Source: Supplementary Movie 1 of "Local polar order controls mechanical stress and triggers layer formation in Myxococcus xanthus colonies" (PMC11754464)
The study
The authors measure cell orientation, velocity, polarity and force at cell scale in thin layers of this rod-shaped gliding soil bacterium, and ask how these relate to colony shape.

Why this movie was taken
It presents the traction force microscopy data. Cells lie on a soft polyacrylamide gel (430 Pa shear modulus for main-text data) with embedded 110 nm fluorescent beads, imaged from below at 25 °C. The strain is not stated for this movie. Left: bright field; orange bars, local cell orientation (director field); red labels, +1/2 (comet-like) and blue labels, −1/2 (triangular) topological defects, with their orientations. Middle: beads (shown red); white arrows, tangential displacement of the gel surface. Right: reconstructed traction (shear stress of cells on gel), colour 0-50 Pa, black arrows for traction vectors. The first frame has no arrows and uniform zero traction; the reference state is not stated in the text available. One frame per 15 s, clock 0.25 to 59.75 min. Scale bar 10 µm.

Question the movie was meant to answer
How are cell alignment, defects, gel deformation and traction distributed in a thin cell layer, and how do they vary over time?

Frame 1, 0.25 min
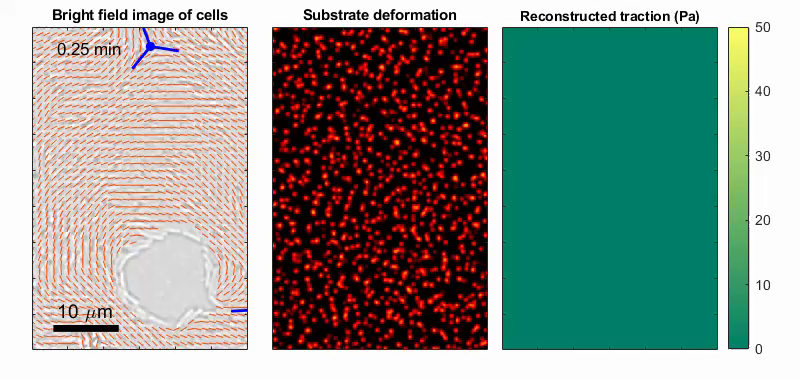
The system is a crowded sheet of Myxococcus xanthus, flexible rods several micrometres long. From other work, these cells move along their long axis using two engines: Agl–Glt gliding complexes that couple to the substrate along the cell body, and type IV pili that extend from the leading pole, attach and retract. They also reverse direction every several minutes by swapping their poles. Packed rods align with their neighbours, so the sheet behaves like an active nematic, with defects where alignment cannot be continuous. The soft gel beneath acts as a force sensor: cells pushing or pulling on it shift the embedded beads, and traction is calculated from that shift.

At this moment the cells are already well ordered. They lie side by side in a broad arch over a cell-free gap roughly 14 µm across, and those at its rim lie mostly along the edge rather than pointing into it. A −1/2 defect sits where differently oriented domains meet beyond the arch, and the arm of another enters beside the gap. The beads are scattered without visible pattern, as expected of markers embedded at random. The uniform zero traction probably means this frame serves as the reference, so it does not show that the cells are exerting no force; later maps may then report changes since this moment.

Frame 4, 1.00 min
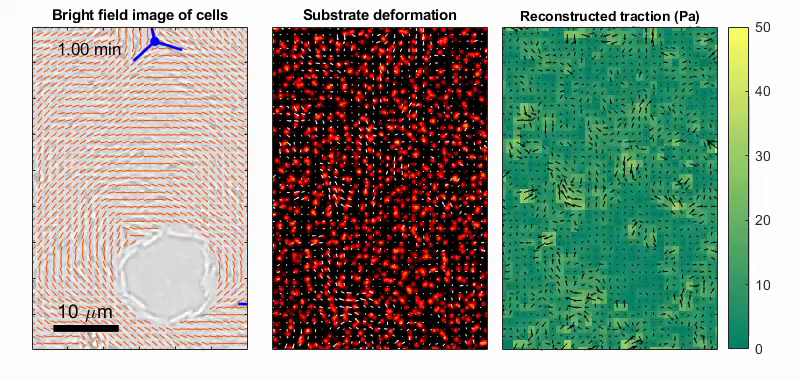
The cells are pulling and pushing on the gel in small, scattered patches, while their alignment hardly changes. Within 15 s of the zero map, traction appears in spots a few micrometres across, about a cell length or less, most reaching some 20-35 Pa. Gel under the cell-free gap stays mostly quiet, which argues that much of the signal comes from cells rather than bead-tracking noise. The abrupt start also supports the first frame being the reference, so these maps probably show change since then.

The patches differ in lifetime. One on the arch's flank persists and strengthens, whereas a bright spot at the field's edge lasts a single frame and could be an artefact. By 1.00 min traction also rises beside the gap's rim. Probably gliding complexes and pili load locally, while opposing neighbours partly cancel.

Rim cells have closed a pointed corner of the gap, rounding it. The −1/2 defect drifts only slightly, and the strongest traction lies away from it.

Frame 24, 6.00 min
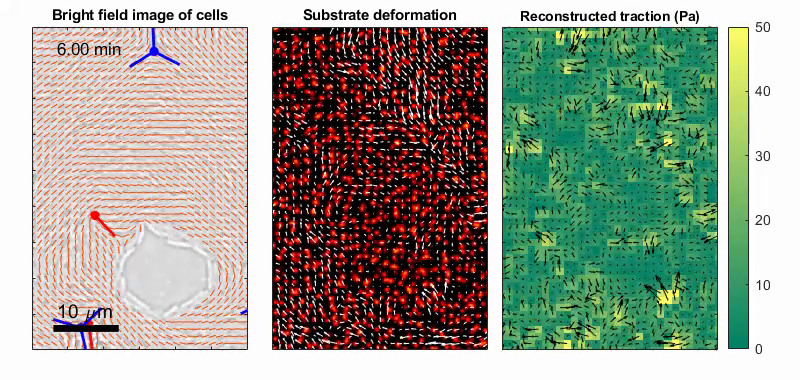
The cells keep changing where they load the gel, in patches that turn over within minutes. Map-averaged traction rises from about 9 to 12 Pa between 1 and 6 min, but if the first frame is the reference, part of this rise must be growing difference from that frame rather than harder pushing. Traction on one flank of the arch reaches the 50 Pa display ceiling around 4-5 min, then weakens, while a patch at the gap's rim flares repeatedly and is strong again at 6.00 min. Such turnover suggests that adhesions and pili engage and release, though these frames do not identify which engine acts. Bead displacements become coherent over about 10 µm, probably because elastic gel sums neighbouring forces; slow drift could contribute.

The sheet's order is also being rearranged. A ±1/2 pair appears beside the persistent −1/2 defect and is gone by 4.25 min, consistent with creation and annihilation, although the nearby image edge makes detection less certain. Another ±1/2 pair is detected at the field's lower edge from about 1.5 min and, with flickers, is still there at 6.00 min. A +1/2 appears between the arch and the gap at 5.25 min, and the rim sharpens into a corner facing it; the gap's boundary may supply the compensating charge. The lasting −1/2 and this +1/2 do not sit on the strongest traction, and the gap stays about the same size.

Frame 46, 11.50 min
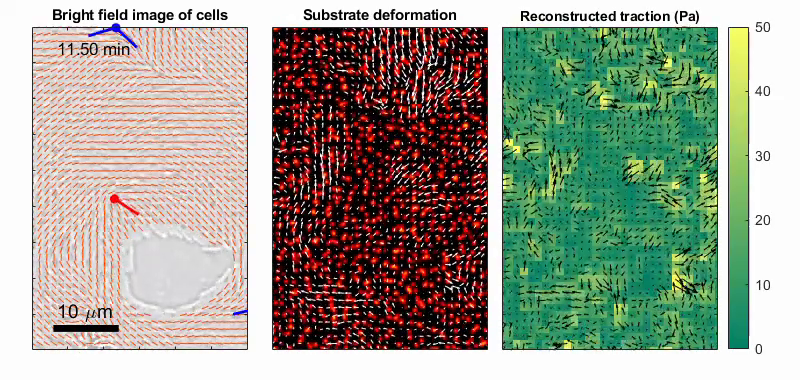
The cells are resculpting the gap's rim while the sheet's overall order holds. The corner facing the +1/2 defect has rounded off, and by 11.50 min the gap tapers to a point on its opposite flank, at roughly constant area. A traction patch keeps recurring beside this new corner, so rim cells may be deforming the edge as they load the gel, though this is only a spatial match.

At the field's lower edge, traction climbs to the 50 Pa ceiling at about 7–8 min around the ±1/2 pair that was already there, so the load follows the pair rather than preceding it. By 9.75 min the pair is gone, and the load has largely faded by 10.5 min. Strong traction can therefore accompany defects, but the lasting +1/2 wanders about 5 µm without such a load. Beyond the arch, two −1/2 defects briefly coexist before one remains, so the survivor may be a replacement rather than the original.

Along one flank the gel shifts in one direction over nearly 20 µm, peaking near 8.75 min. Its lower half runs parallel to the cells, consistent with propulsion along their long axes, but the strongest part, with the hotspot, lies where the rods bend over into the crown and runs obliquely or across them. Axial propulsion alone therefore does not explain it; stretched gel probably carries force from neighbouring cells.

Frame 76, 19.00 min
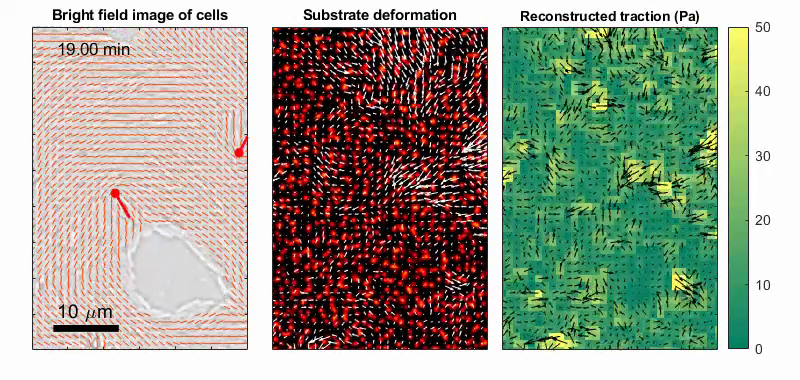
The cells are shifting their load from one flank of the arch to the other. On the earlier flank the coherent gel shift mostly relaxes by 19.00 min, as elastic gel should when propulsion weakens or opposing cells cancel. On the opposite flank it builds from about 15 min, with small spots of traction reaching the 50 Pa display ceiling by 19.00 min. Growing displacement near the field's edge precedes a new +1/2 defect first detected there at 18.25 min, so active forcing may be bending the alignment, although edge effects are possible and any partner could lie outside.

The lasting +1/2 swings its axis by tens of degrees, then partly back, but barely travels. Frequent reversals or the nearby gap may limit its propulsion. The −1/2 beyond the arch probably leaves the field.

The gap's pointed corner reshapes and reforms about 6–7 µm along the rim, while the nearby traction patch stays put. This weakens my suggestion that the patch pulls out the corner; it could partly reflect load already present in the reference.

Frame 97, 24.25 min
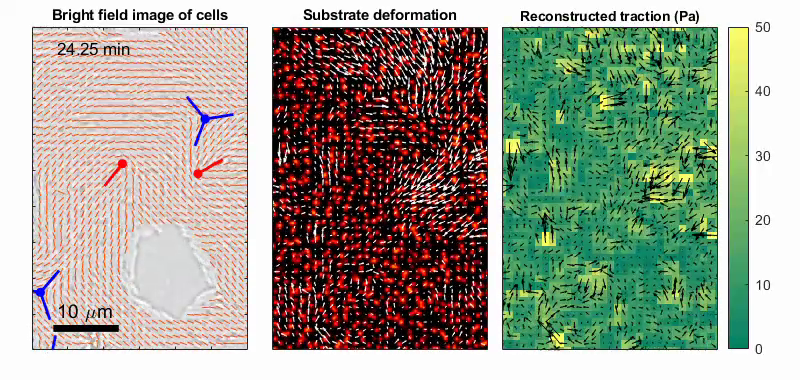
The cells are now driving comet-like distortions forward through the sheet. The +1/2 defect that appeared beside the field's edge stays there until about 21 min, then advances some 7 µm by 24.25 min with its rounded head leading, as expected of +1/2 defects in an extensile active nematic. A loaded region with a broad fan of gel displacement lies about 4 µm ahead of its head at 21 min and hardly moves; by 24 min the core sits within it. That load was present before the defect arrived, so the defect is moving into a strongly loaded region rather than carrying the load with it.

Behind it, a −1/2 defect appears by 23 min and persists; its partner may be another +1/2 glimpsed at the edge. At the opposite edge of the field a second −1/2 is established from 21 min, with a +1/2 flickering beside it for under a minute, so new defects are arising or entering there too. The lasting +1/2 also creeps 4–5 µm head-first, turning strongly, with only modest local traction, so defect motion does not require a nearby hotspot.

The earlier flank's coherent shift returns around 21–22.5 min and fades again, so the flanks load intermittently rather than simply switching.

Rim cells fill in the gap's pointed corner, slightly shrinking it.

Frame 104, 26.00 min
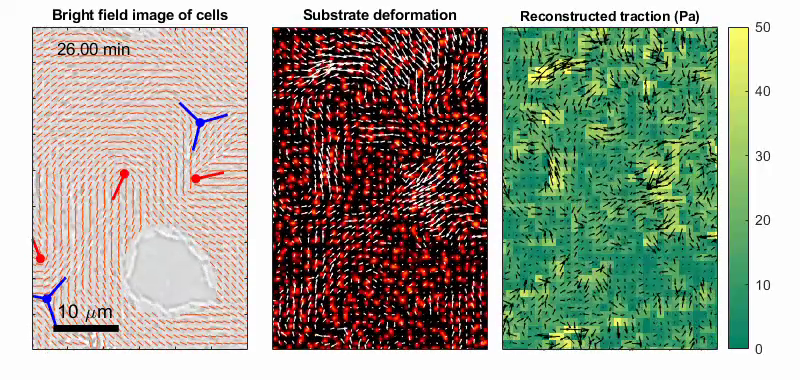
The cells are moving their coherent load again, this time onto the arch's outer crown. From about 24.75 min, gel there shifts parallel to the aligned rods over roughly 10 µm, and by 26.00 min a traction patch reaches the 50 Pa ceiling. This fits propulsion along the long axis, perhaps by many neighbours briefly pushing the same way. Meanwhile the broad fan around the advancing +1/2 defect peaks around 24.50–24.75 min, then shrinks, and the defect nearly stalls. Weaker forcing could explain the stall, as could elastic resistance from bent cells, but timing alone cannot decide.

Another +1/2 is detected at the field's edge from 25.00 min, its head toward the −1/2 already there. They remain about 6 µm apart, so annihilation is possible but not seen. The lasting +1/2 steps back about 2 µm within 15 s and stays there; local reorientation or a detection jump seems likelier than steady motion.

Rim cells sharpen one corner of the gap as nearby traction fades, further weakening the idea that this patch pulls it out.

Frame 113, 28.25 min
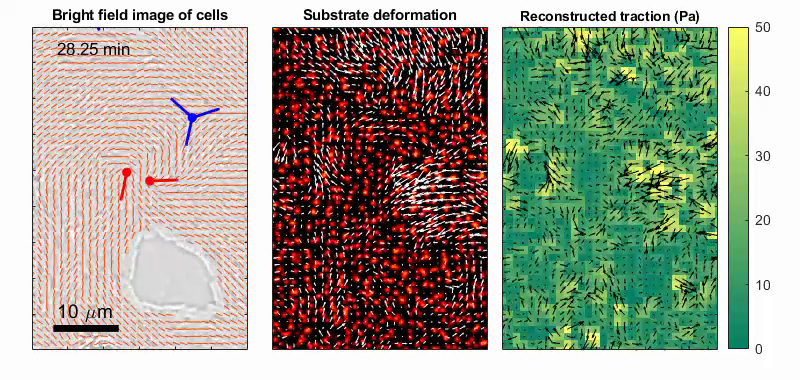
The cells resume driving the mobile +1/2 defect forward, about 7 µm head-first in 2.25 min, so its earlier stall was only a pause. By 28.25 min it lies less than 4 µm from the lasting +1/2, which barely moves, and farther from the −1/2 beyond the arch. Passive nematic elasticity would generally repel the like pair and attract the unlike one, so active propulsion probably dominates here, although the gap and surrounding alignment also matter.

The strong traction does not travel with the head: it largely stays put and now lies in the defect's tail. There the gel shift realigns with the rods, consistent with collective force along their long axes. This weakens any picture of a hotspot pulling the head from in front.

At the opposite edge, the ±1/2 pair closes to about 4 µm, but the −1/2 disappears first, leaving a +1/2 that is gone by 27.25 min. Annihilation or exit are both possible. The crown's axial load fades, giving way to a broader oblique gel shift.

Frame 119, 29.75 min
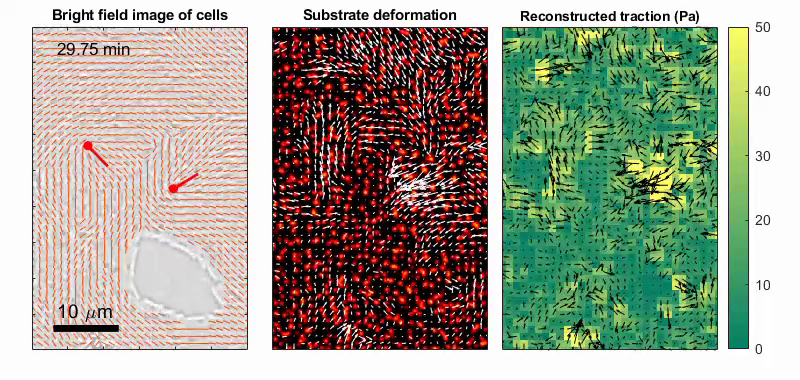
The cells drive the two +1/2 defects apart instead of bringing them into contact: their spacing grows from under 4 to nearly 15 µm. The formerly stationary one turns its tail and runs about 7 µm head-first onto the arch's flank. It covers some 4 µm in one 15 s step, far faster than gliding cells, which typically move about 2 µm in a minute [PMC10803039], so local reorientation probably moves the core faster than the cells themselves travel, unless detection jumped. The other swings its tail by tens of degrees and retreats about 4 µm, roughly tail-first. Like-defect repulsion, overridden in the approach, may now be winning, helped by this rotation; reversals are another possibility.

On the first defect's new flank, the gel shift shows no preference for the rods' axis until 29.00 min, then matches it below the core from 29.25 min, as the defect arrives and the rods there turn; above the core the shift still runs across the rods. The match therefore comes with the realignment rather than before it, and gives no sign that axial pushing drew the defect in. The retreating defect ends beside the persistent hotspot, which flares around 29.25 min and stays behind its head.

The −1/2 vanishes by 28.50 min while both +1/2 defects survive. That argues against annihilation with either; missed detection is plausible.

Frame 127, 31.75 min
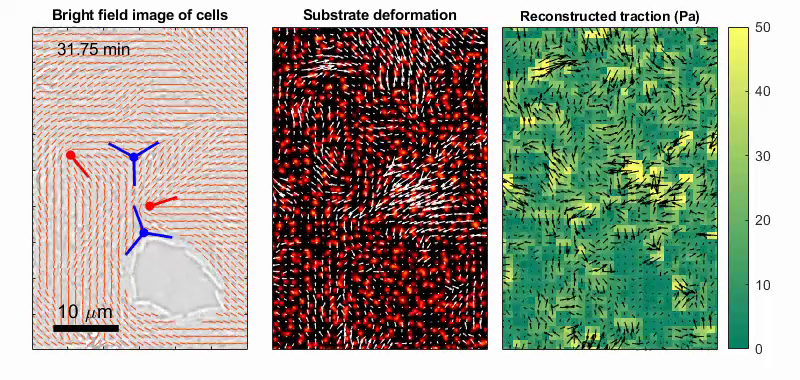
The cells drive both +1/2 defects forward again, so the retreat I described was temporary. The one near the hotspot advances about 4.5 µm head-first, mostly by 31.00 min, bringing it close to the gap. At 31.50 min its core is placed about 3 µm farther forward and is back within 15 s, so detection flickering between two nearby kinks is likelier than cell movement. The arch-flank defect shifts about 3 µm, more sideways than head-first.

A −1/2 appears at the gap's rim by 30.50 min and stays, about 4 µm from the approaching +1/2. Rim cells that stay along the edge probably cannot match the surrounding domains, creating this mismatch. Another −1/2 reappears between the two +1/2 defects by 31.50 min, consistent with an earlier missed detection, though a new defect is possible.

The hotspot flares around 30.50–30.75 min, then fragments behind the advancing head, while gel displacement there spreads along the rods. Axial displacement on the arch flank fades even as its defect moves, further evidence that defect motion does not track local load.

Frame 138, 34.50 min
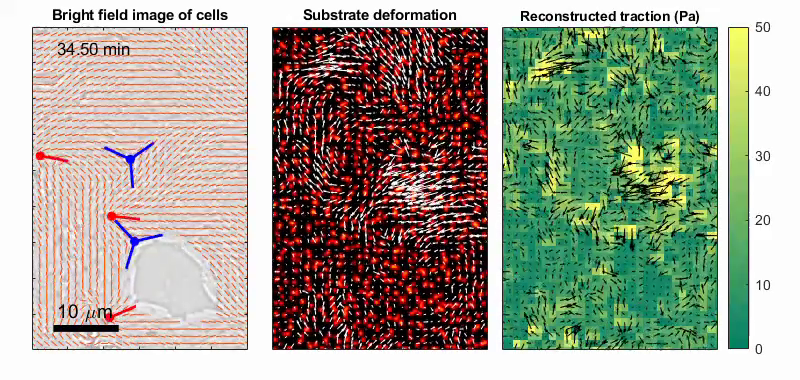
The cells carry both +1/2 defects onward while building their load well behind one of them. The defect near the gap runs about 6 µm head-first, mostly by 32.75 min, then jitters and stalls. It passes the rim's −1/2 within about 3.5 µm, yet both survive, so opposite charge alone does not force annihilation here; propulsion or anchoring by the gap's rim may prevent it. The arch-flank defect gains nearly 5 µm and nears the field's edge.

The hotspot regathers to the 50 Pa ceiling after that stall, about 13 µm behind the stalled head. Gel displacement there grows to 34.50 min, largely parallel to the rods, probably because more neighbours push the same way. This strengthens the case that local load and defect speed are not tightly coupled.

A third +1/2 appears at the gap's lower rim by 32.00 min, persists, and moves about 4 µm away from the rim, head-first. Rim cells reshape the gap toward a dome with a flatter base, so boundary remodelling may have released this defect, balancing the rim's −1/2.

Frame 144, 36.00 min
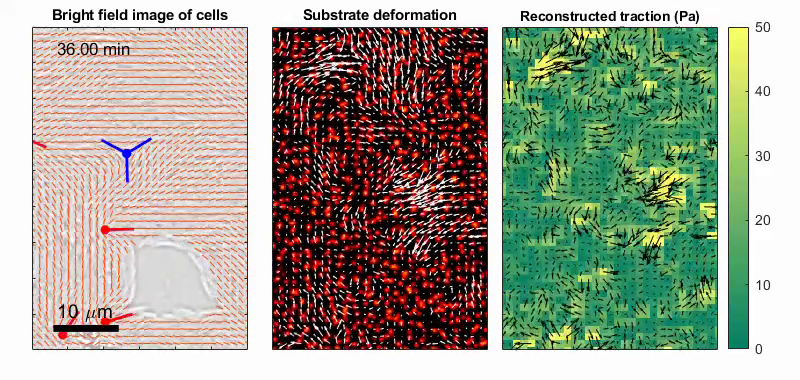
The cells release part of the large load behind the gap-side +1/2 defect. Traction there stays at the 50 Pa ceiling but contracts unevenly to a compact patch by 36.00 min, while the surrounding gel shift shrinks and turns oblique. Fewer neighbours probably push the same way now, so elastic gel springs back. A separate patch on the arch's outer crown stays strong, well away from any detected defect.

The rim's −1/2 vanishes by 34.75 min and stays undetected, although both +1/2 defects nearest the gap survive. That argues against annihilation with either. Its mismatch may have been absorbed by the boundary as rods align along the gap's flank, though detection beside a cell-free area is uncertain. The gap-side +1/2 then slides about 2–3 µm along that flank, largely across its own axis, so boundary alignment may be steering it more than head-first propulsion.

The arch-flank +1/2 reaches the field's edge, its core mostly out of view from 35.00 min. Another +1/2 appears by 35.75 min near the field's lower corner, possibly entering from outside.

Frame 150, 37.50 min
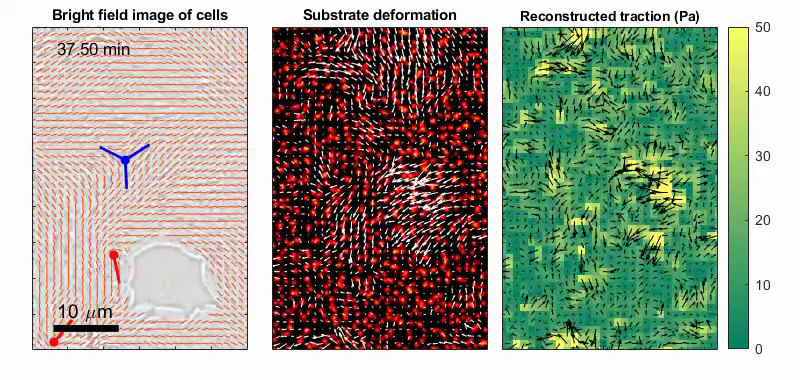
The cells at the gap's flank are now steering the gap-side +1/2 defect. It moves about 4 µm along the flank, mostly by 37.00 min, while its tail swings from lying beyond the gap's crown to lying beside the flank. That makes the later motion largely tail-first, so boundary alignment or reversals probably outweigh simple head-first propulsion. A brief flip of the axis at 37.25 min suggests the core sits between two competing alignments, or that detection is unstable there.

The +1/2 at the gap's lower corner disappears by 36.75 min with no −1/2 seen beside it. The rim cells reshaping there may have absorbed its mismatch, though a missed detection is possible. The one near the field's corner persists, while the edge +1/2 never settles in view.

Cells at the hotspot re-form an axial gel shift through about 37.25 min before it shrinks slightly, so the earlier release was only partial. Beyond the arch, gel shifts largely across the rods, suggesting elastic spread, drift or lateral pulling, not just propulsion along their axes.

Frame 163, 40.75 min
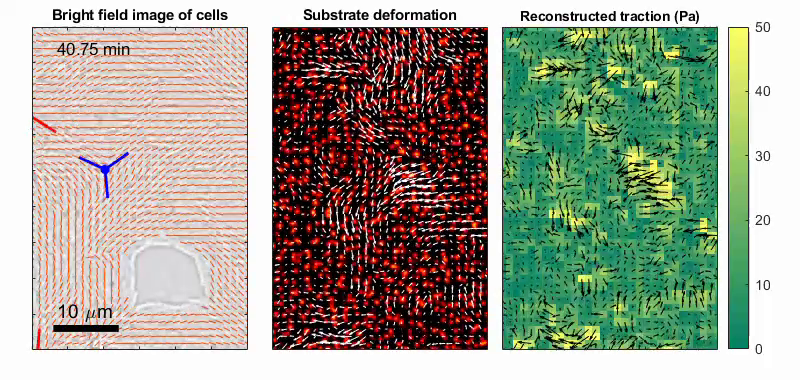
The rim cells appear to take over the gap-side +1/2 defect. Its tail swings from along the flank to point into the gap by 38.00 min, and the defect is undetected from 38.25 min onward. The surviving −1/2 is still more than 10 µm away, so those two did not annihilate. More likely the rods at the rim absorbed the mismatch, since steeply different alignments still meet beside the gap; detection could also fail at that kink. Over the interval, cells close in on the gap from its broad lower corner, cutting its area by nearly a fifth, from about 90 to 75 µm², the fastest loss so far.

The −1/2 moves about 3 µm, chiefly after 39.75 min, toward the arch's flank and staying the same distance from the gap. Its surroundings carry little sustained traction, so rods reorienting nearby could suffice. The corner +1/2 slips to the field's edge, and another flickers at a different edge, mostly out of view.

At the hotspot, traction stays near or at the 50 Pa ceiling while gel shift becomes more closely parallel to the rods by 39.75–40.75 min, again suggesting collective axial force, here with no detected defect nearby. The crosswise shift beyond the arch hardly changes.

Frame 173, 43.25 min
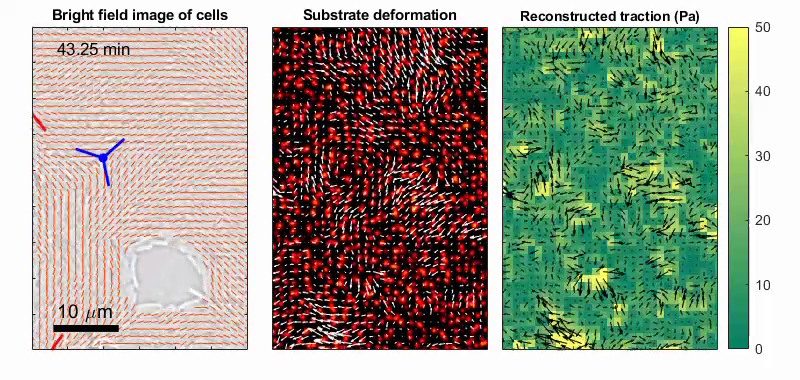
The cells let the long-lived hotspot unload while building force elsewhere. Its axial gel shift turns oblique to the rods, and its traction stretches into a band, then breaks into weaker patches by 43.25 min, probably as fewer neighbours push together. Meanwhile traction rises on the opposite flank, beside the gap's rim and at the field's lower edge. That lower-edge load fades around 41.50–42.00 min before returning to the 50 Pa ceiling, again pointing to intermittent engagement. Beyond the arch, the crosswise gel shift holds up until about 42.00 min, then subsides somewhat.

The −1/2 defect wanders less than 2 µm net, turning mainly after 42.75 min, so this redistribution of load barely moves it. The +1/2 detections remain at the field's edges and are too unstable to track.

From about 41.25 min a single rod begins to tilt out of the rim at the gap's lower corner, and by 42.00 min it projects about 2 µm into the cell-free area, one end still among its neighbours. The gap's overall area falls only slightly. The steep kink on the opposite rim looks smoother, consistent with rods there absorbing the lost defect's mismatch.

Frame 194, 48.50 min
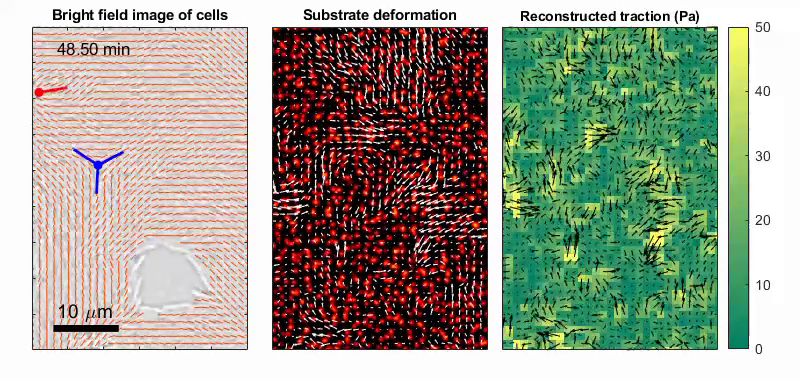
The cells rebuild force along the arch's flank while unloading two older sites. Beside the long-lived hotspot, gel shift runs closely parallel to the rods from about 45 min, and by 48.50 min traction at the 50 Pa ceiling reaches the gap's crown, so the earlier break-up was another pause in collective axial pushing. The lower-edge load lasts through 46.75 min, then eases; the rim patch starts to weaken too. On the opposite flank, a strong patch persists from about 45 min, but its gel shift runs across the rods, so axial propulsion alone does not explain it.

The −1/2 defect moves about 3.5 µm and returns by 45.75 min, again without a matching hotspot. A +1/2 core appears at the field's edge only at 48.50 min.

The rod projecting into the gap stays there through the whole interval, still tilted into the cell-free area at 48.50 min. It neither crosses the gap nor withdraws for over six minutes, so it is probably held by its embedded end or by its neighbours, or lacks a propulsive grip over most of its free length. The rim around it keeps being rebuilt, and the cells next to it close up against its base.

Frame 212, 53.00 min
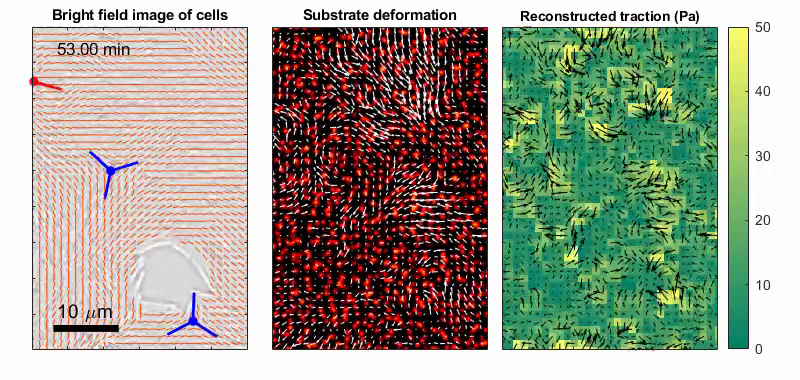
The cells at the gap's lower corner change the local order: they reshape the rim, and a −1/2 defect appears just outside it by 52.25 min and remains at 53.00 min. The projecting rod stays in the gap until about 51.5 min, then lies down onto a packet of parallel rods that ends bluntly at the rim. By 52.25 min other rods stand steeply beside those blunt ends, and the −1/2 marks the place where packet, upright rods and the domain below meet. No +1/2 is detected beside it, so the boundary may hold the compensating charge. Traction beside this corner strengthens by 51.50 min, before the defect is seen, and touches the 50 Pa ceiling at 53.00 min; rim cells could be loading the gel as they turn, but this is only a match in time and place.

On the arch's flanks, cells shed their strongest loads, mostly after 50.75 min. Near the long-lived hotspot the gel shift stays coherent but turns, so unloading there is partial. Beyond the arch, a shift largely across the rods grows again, so axial propulsion alone does not explain it. The older −1/2 drifts only about 2 µm.

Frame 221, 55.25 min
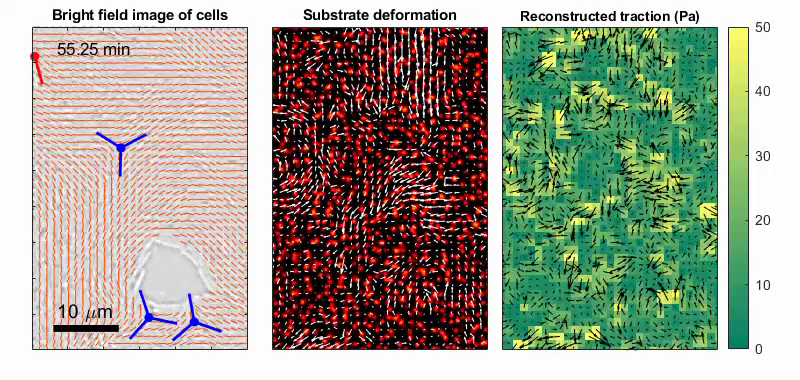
The rim cells now support a second −1/2 defect. It appears at the gap's other lower corner by 53.25 min and persists 7–8 µm from the first, with no +1/2 detected nearby. This sharpens my boundary explanation: if rods follow the rim all the way around, their alignment makes one full turn, a charge of +1 that two −1/2 defects outside would balance. The first corner blunts after 54.25 min, yet its defect stays, so a sharp corner is not needed to hold it. Traction persists beside it.

Above the gap, gel shift on the arch's flank strengthens and curves with the rods toward the crown by about 54.50 min, consistent with axial propulsion along bent cell files; its flank portion then weakens. Beyond the arch, traction patches fade unevenly while the crosswise shift becomes straighter and broader, so elastic spread or drift probably contributes.

The older −1/2 drifts about 3.5–4 µm away from the gap without a hotspot at its core.

